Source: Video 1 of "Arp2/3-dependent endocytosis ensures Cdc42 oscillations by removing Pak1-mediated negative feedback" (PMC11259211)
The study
The authors work with the rod-shaped fission yeast Schizosaccharomyces pombe, which grows from its two cell ends. They film the polarity GTPase Cdc42 and its regulators in living cells, with and without actin-disrupting drugs or mutations, and combine this with mathematical models to ask how actin structures and membrane trafficking relate to Cdc42 regulation.

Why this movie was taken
It is the solvent control (DMSO; 0.1% in YE medium according to the methods) for the drug treatments. It shows one interphase cell expressing CRIB-3xGFP, a fluorescent probe that binds active Cdc42. Single panel, one channel, shown in greyscale that appears inverted (darker = more signal). Laser scanning confocal imaging at room temperature (23-25°C), one frame per minute for 1 h, played at 7 frames per second. The red printed clock runs from 00:00:00 to 00:59:00 (read as h:min:s). The file has a few more frames than distinct time points, so some are repeats. No scale is stated for the movie.

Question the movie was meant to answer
Where is active Cdc42 found in a control cell, and does its distribution change over an hour, and if so how?

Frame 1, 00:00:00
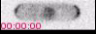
This fission yeast cell concentrates active Cdc42 at both of its growing ends, and unequally. Cdc42 is a small GTPase that switches on when guanine-nucleotide exchange factors (Scd1 and Gef1 in this yeast) load it with GTP, and off when GTPase-activating proteins speed hydrolysis. From other work, Cdc42-GTP recruits Scd1 through the scaffold Scd2, so active patches reinforce themselves. It also activates the formin For3 and promotes exocytosis, directing actin cables and wall-building secretion to the tips, while endocytic actin patches retrieve membrane there. The study asks whether that actin and membrane traffic feeds back on Cdc42; this solvent-treated cell sets the baseline.

CRIB-3xGFP, which binds GTP-loaded Cdc42, forms a cortical crescent at each end and leaves the sides almost bare. One end, which I'll call the strong end, carries the broader, more intense crescent, with a focus near its apex; the weaker end's crescent is fainter and sits off-centre on the dome. Both ends are therefore probably competent to grow, but one frame cannot show growth or whether the imbalance lasts. The rounded mid-cell signal is most likely the nucleus, where this probe is known to accumulate, so I would not read it as active Cdc42. A single mid-cell nucleus and no septal band fit interphase.

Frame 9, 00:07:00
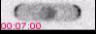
The cell redistributes active Cdc42 between and within its two ends over minutes, so "strong" and "weak" ends described a moment, not a fixed hierarchy. The first surprise comes at once: by 1 min the initially strong end, which I'll now call the first end, has lost more than four-fifths of its CRIB, while the opposite end barely changes. By 2 min the first end has rebuilt a crescent on one shoulder, and the opposite end has gathered its CRIB into a compact apical focus. At 3 min the opposite end leads; by 4 min it has dimmed and the first end has partly recovered. At 5-6 min both carry intense crescents, and at 7 min the first end leads again.

Such fluctuations are known in fission yeast, with published periods of about 4-6 min, and have been modelled with self-amplifying activation, delayed inhibition and competition between tips for limited activators (PMC7464287). The opposite changes at 3 min fit competition. The loss at 1 min, without a matching gain at the other tip, fits local inactivation better; the cell's sides stay sharp then, so focus loss is unlikely. Both tips being strong at 5-6 min argues against strict alternation.

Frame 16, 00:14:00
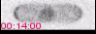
The cell keeps active Cdc42 at both ends for several minutes, then rapidly loses most of it from the first end, as it did at 1 min. From 8 to 12 min the CRIB crescent there persists while its focus wanders from one shoulder to the other and back through the apex, peaking as a broad, intense cap at 12 min. By 13 min it has shrunk to a small apical spot, and at 14 min it is almost gone.

Loss within about two minutes suggests that inactivation or removal, probably through delayed negative feedback, GTPase-activating proteins or membrane retrieval, has outpaced Scd1-driven activation. The opposite end first strengthens as the cap shrinks, so that it leads at 13 min, which fits competition. At 14 min it also falls by about half, leaving little active Cdc42 at either tip, so the loss is not a simple transfer between ends. The cell's sides are about as sharp at 14 as at 13 min, so focal drift alone is a poor explanation, though tilt of the tip cannot be excluded.

The cell is growing: it is about 5% longer than at 0 min. Roughly two-thirds of the gain lies at the first end and the rest at the opposite end, if the cell has not shifted.

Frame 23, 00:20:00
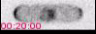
The cell again shifts active Cdc42 between its ends, and tip patches collapse and rebuild within about a minute. The end almost bare at 14 min carries an intense CRIB crescent by 15 min, broadens it into several foci at 17 min and focuses it at the apex by 18 min. The opposite end fades over the same minutes, is nearly bare at 17 min, and starts to recover at 18 min. At 19 min the relation flips: the first end is nearly empty while the opposite end keeps a modest crescent, which becomes an intense cap at 20 min as the first end regains a moderate one.

The fading of one tip while the other is strong fits tips competing for shared regulators such as Scd1-Scd2, with positive feedback rebuilding patches and delayed inhibition removing them. At 19 min, however, the opposite end hardly gains as the first end empties, so little active Cdc42 remains at either tip, as at 14 min. The five-minute gap between these two dips resembles published oscillations, but 13 min separated the dips at 1 and 14 min, so no period is established. The outline is blurrier at 17-19 min, so tilt could exaggerate the 19-min loss; yet the first end was strong at 17-18 min despite that blur.

The nucleus shows a compact, intense CRIB region at 20 min, when the cell is sharper. Nuclear CRIB is reported to be unrelated to Cdc42 (PMC5106388).

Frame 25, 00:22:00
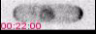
The cell swings active Cdc42 back to its first end, and for two minutes both ends are active before the opposite one drops out. At 20 min, just after its collapse, the first end holds only a moderate, patchy crescent. By 21 min CRIB spans its dome as a broad, intense crescent, roughly three times stronger, while the opposite end has lost about a third of its signal but is still clearly active. Only at 22 min has the opposite end faded to a faint rim. Active Cdc42 at the two tips together is highest at 21 min, so the first end's gain is not simply taken from the other. Self-amplifying activation at one tip probably draws shared regulators such as Scd1-Scd2 from the other, though delayed local inhibition there would look similar. One-minute sampling cannot show which change began first.

Within the first end, the broad crescent then concentrates into a thick apical cap, leaving a smaller focus on one shoulder. Patches probably compete within a tip as well as between tips. The compact nuclear signal of 20 min has already dispersed, so it did not mark a lasting change.

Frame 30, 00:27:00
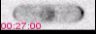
The cell puts active Cdc42 at its first end through another cycle of partial loss and recovery. Its thick cap thins at 23 min and breaks into weak foci along one shoulder at 24 min, while the opposite end rises to a clear apical crescent. By 25 min the first end has rebuilt an intense crescent and the opposite end has faded. Dips near 14, 19 and 24 min are evenly spaced, but three are too few to establish a rhythm, and none as deep occurred between 1 and 14 min. The opposite end's rise makes focus loss alone unlikely, and fits competition combined with delayed inhibition.

Residual CRIB on the shoulder at 24 min could have seeded the rebuilding. From 25 to 27 min the first end stays dominant as its crescent narrows to an apical focus, probably by local self-amplification. The opposite end becomes nearly bare at 27 min, as it was at 17 min. The first end has advanced by about 1-2% of cell length since 20 min while the other holds position, so growth now lies mainly at the first end.

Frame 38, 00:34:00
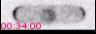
The cell re-establishes active Cdc42 at its opposite end, then shares it between both ends before that end takes the lead. CRIB returns there by 28 min as a patchy crescent with separate foci, then gathers at the apex by 29-30 min. The first end stays strong at 28-29 min, so activation at one tip need not immediately deplete the other. The first end eases at 30 min and peaks again at 31 min as the opposite end weakens. At 32 min both are active; at 33 min the first end falls to about half while the opposite end holds its level in two foci. By 34 min these have become one intense cap, probably through local self-amplification, and the first end has barely recovered.

The first end's dips now fall at irregular intervals: none occurs at 29 min, a mild one at 30 and a deeper one at 33, so a regular five-minute rhythm is not supported.

The first end has advanced by about 2% of cell length since 27 min; the opposite end's smaller apparent advance could largely reflect its thicker crescent. Brief Cdc42 dominance therefore does not instantly redirect extension, perhaps because wall building integrates activity over longer times.

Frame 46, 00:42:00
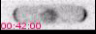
The cell returns active Cdc42 to its first end, which leads through 42 min apart from a brief dip, and that end is the one extending. At 35 min its CRIB crescent is broad and fairly weak, with a separate shoulder focus, while the opposite end is still strong. By 37 min the first end has an intense apical cap and the opposite end is nearly bare, again fitting competition for shared activators. The cap stays strong through 39 min, with its peak moving off the apex toward one shoulder. At 40 min it thins by about a third to a patchy crescent while the opposite end strengthens; at 41 min the cap is back at full strength. Positive feedback therefore restores the cap within a minute, and leadership does not mean steady activity.

The opposite end regains a shoulder focus by 41 min and keeps a moderate crescent at 42 min without displacing the cap, so competition is incomplete.

The first end has advanced by roughly 2-3% of cell length since 34 min while the other holds position. Cdc42 activity that is high on average probably directs secretion and wall building to this tip.

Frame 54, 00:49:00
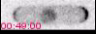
The cell interrupts the dominance of its first end, fails once to restore it, then rebuilds a larger active-Cdc42 cap there. CRIB at that end is still intense at 43 min, but by 44 min it has halved to a thin, diffuse rim while the opposite end strengthens into a clear crescent. The dimmed end keeps a fairly crisp outline, so delayed inhibition plus competition explains this better than focus loss.

Recovery is halting. Weak foci remain at 45 min and separate shoulder and apical foci form by 46 min, but at 47 min the crescent thins again while the opposite end stays moderate. Within the next minute CRIB at the first end triples to a thick cap at 48 min as the opposite end fades. The 46-min foci therefore did not simply merge into the cap. One possibility is that self-amplification had to pass a threshold that the first attempt did not reach, perhaps because inhibitors lingered. At 49 min the cap has spread, with a distinct shoulder lobe.

The first end has advanced by another 1-2% of cell length while the other holds position, so extension there apparently tolerates several minutes of reduced Cdc42 activity.

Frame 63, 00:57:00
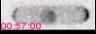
The cell keeps active Cdc42 at its first end throughout, but the active zone contracts and re-expands instead of collapsing as it did at 44 min. CRIB loses its shoulder lobe by 50 min and narrows by 52 min, leaving a compact apical focus with weak flanks at 54-55 min. Activation probably outlasts inhibition at the apex while the flanks lose activity, though competition within the tip would look similar.

The opposite end strengthens to a clear crescent at 54-55 min, then becomes faint at 56 min as the first end's cap broadens again within a minute. These opposite changes again fit tips sharing limited activators, probably Scd1-Scd2, with the surviving focus seeding the re-expansion. At 57 min the cap has eased slightly and the opposite end has partly recovered.

The cell has lengthened by about another 2%, close to its earlier pace, so growth continues. Both ends sit about 1% of cell length farther out. Drift cannot move both ends outward, but a slight shift of the whole cell could hide how the gain divides between them, so renewed growth at the opposite end is possible but unproven.

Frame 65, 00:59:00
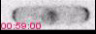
The cell ends the hour sharing active Cdc42 more evenly, after activity at the opposite end rose while the first end declined. By 58 min CRIB at the opposite end has nearly doubled to a clear apical crescent, while the first end's cap keeps its intensity but narrows, losing about a fifth of its total signal. By 59 min that cap has weakened most at its apex, leaving a strong focus on one shoulder and a smaller one on the other, while the opposite end holds a moderate crescent with two foci. Competition for Scd1-Scd2 could explain this, as could local delayed inhibition at the apex; the outline stays crisp, so focus loss is unlikely. At 50-55 min the flanks faded and the apex survived, so neither region is always the one to lose activity.

Over the hour, this control cell confined cortical active Cdc42 mainly to its tips, yet its amount and position fluctuated irregularly, with both competition and coexistence. The first end carried more CRIB in about four-fifths of the time points, and more strongly late in the hour. The cell lengthened by about 18%, with roughly four-fifths of the gain at that end.

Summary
Fission yeast marks its growing ends with GTP-loaded Cdc42. From other work, Scd1, Scd2 and Gef1 support activation, GTPase-activating proteins switch Cdc42 off, and active Cdc42 directs actin cables and secretion to the tips. In this control cell, CRIB marked both ends at 0 min, the first end more strongly. The balance then fluctuated. The first end collapsed within a minute at 1, 14 and 19 min and rebuilt almost as fast; it dipped less deeply near 24, 33, 40 and 44-47 min, and led without interruption from 48 min. The opposite end was nearly bare at 17, 27, 37 and 56 min and led at 20 and 34 min. The ends finished more evenly matched at 59 min. The cell lengthened by about 18%, roughly four-fifths of it at the first end, which also carried more CRIB in about four-fifths of the time points and became stronger over the hour.

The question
Active Cdc42 lies mainly at the cortex of both cell ends, while the sides stay nearly bare; the mid-cell signal is nuclear probe, which is reported to be unrelated to Cdc42 (PMC5106388). Its distribution changes over minutes, within each tip and between tips. The two ends' signals vary in opposition (correlation about -0.4 after removing slow trends), more than independent fluctuations would give, but weakly enough that both are often strong together (5-6 and 21 min) or low together (14 and 19 min). The movie answers cause and regularity only partly. Opposite changes fit competition for shared activators plus delayed inhibition. Dips at 14, 19 and 24 min are spaced like published 4-6 min oscillations (PMC7464287), but over the hour no single period stands out from irregular fluctuation, with one frame per minute. One control cell cannot test the roles of actin or trafficking.

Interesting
First, both ends repeatedly activate Cdc42, yet the first end accounts for most of the lengthening and keeps advancing through its own Cdc42 dips. Growth may integrate Cdc42 activity over time, since this end also has the higher average, or the opposite end may lack other growth machinery. I am confident of the lengthening, less so of its exact division between ends, because a fixed reference on the wall is missing. Wall-labelling pulses with CRIB and exocyst imaging, across many cells, could test this.

Second, the tips do not simply exchange a fixed pool. When the first end drops sharply, the opposite end often rises in the same minute (12-13, 39-40, 43-44, 57-58 min), but at 1 and 19 min it hardly changes and at 14 min it falls too. Competition probably acts together with local inhibition. No consistent order of rise and fall is resolved at one frame per minute; faster z-stacks with Scd1 imaging, or local optogenetic activation at one tip, would separate them.

Third, separate foci form within a tip and can become one cap (33-34 min) or fade before a new cap appears (46-48 min), while an apical peak can fade and leave shoulders (59 min). Patches may compete locally, with rebuilding depending on a threshold. I am fairly sure of the pattern, not the mechanism; imaging Scd1 with GTPase-activating proteins and endocytic markers could test it.

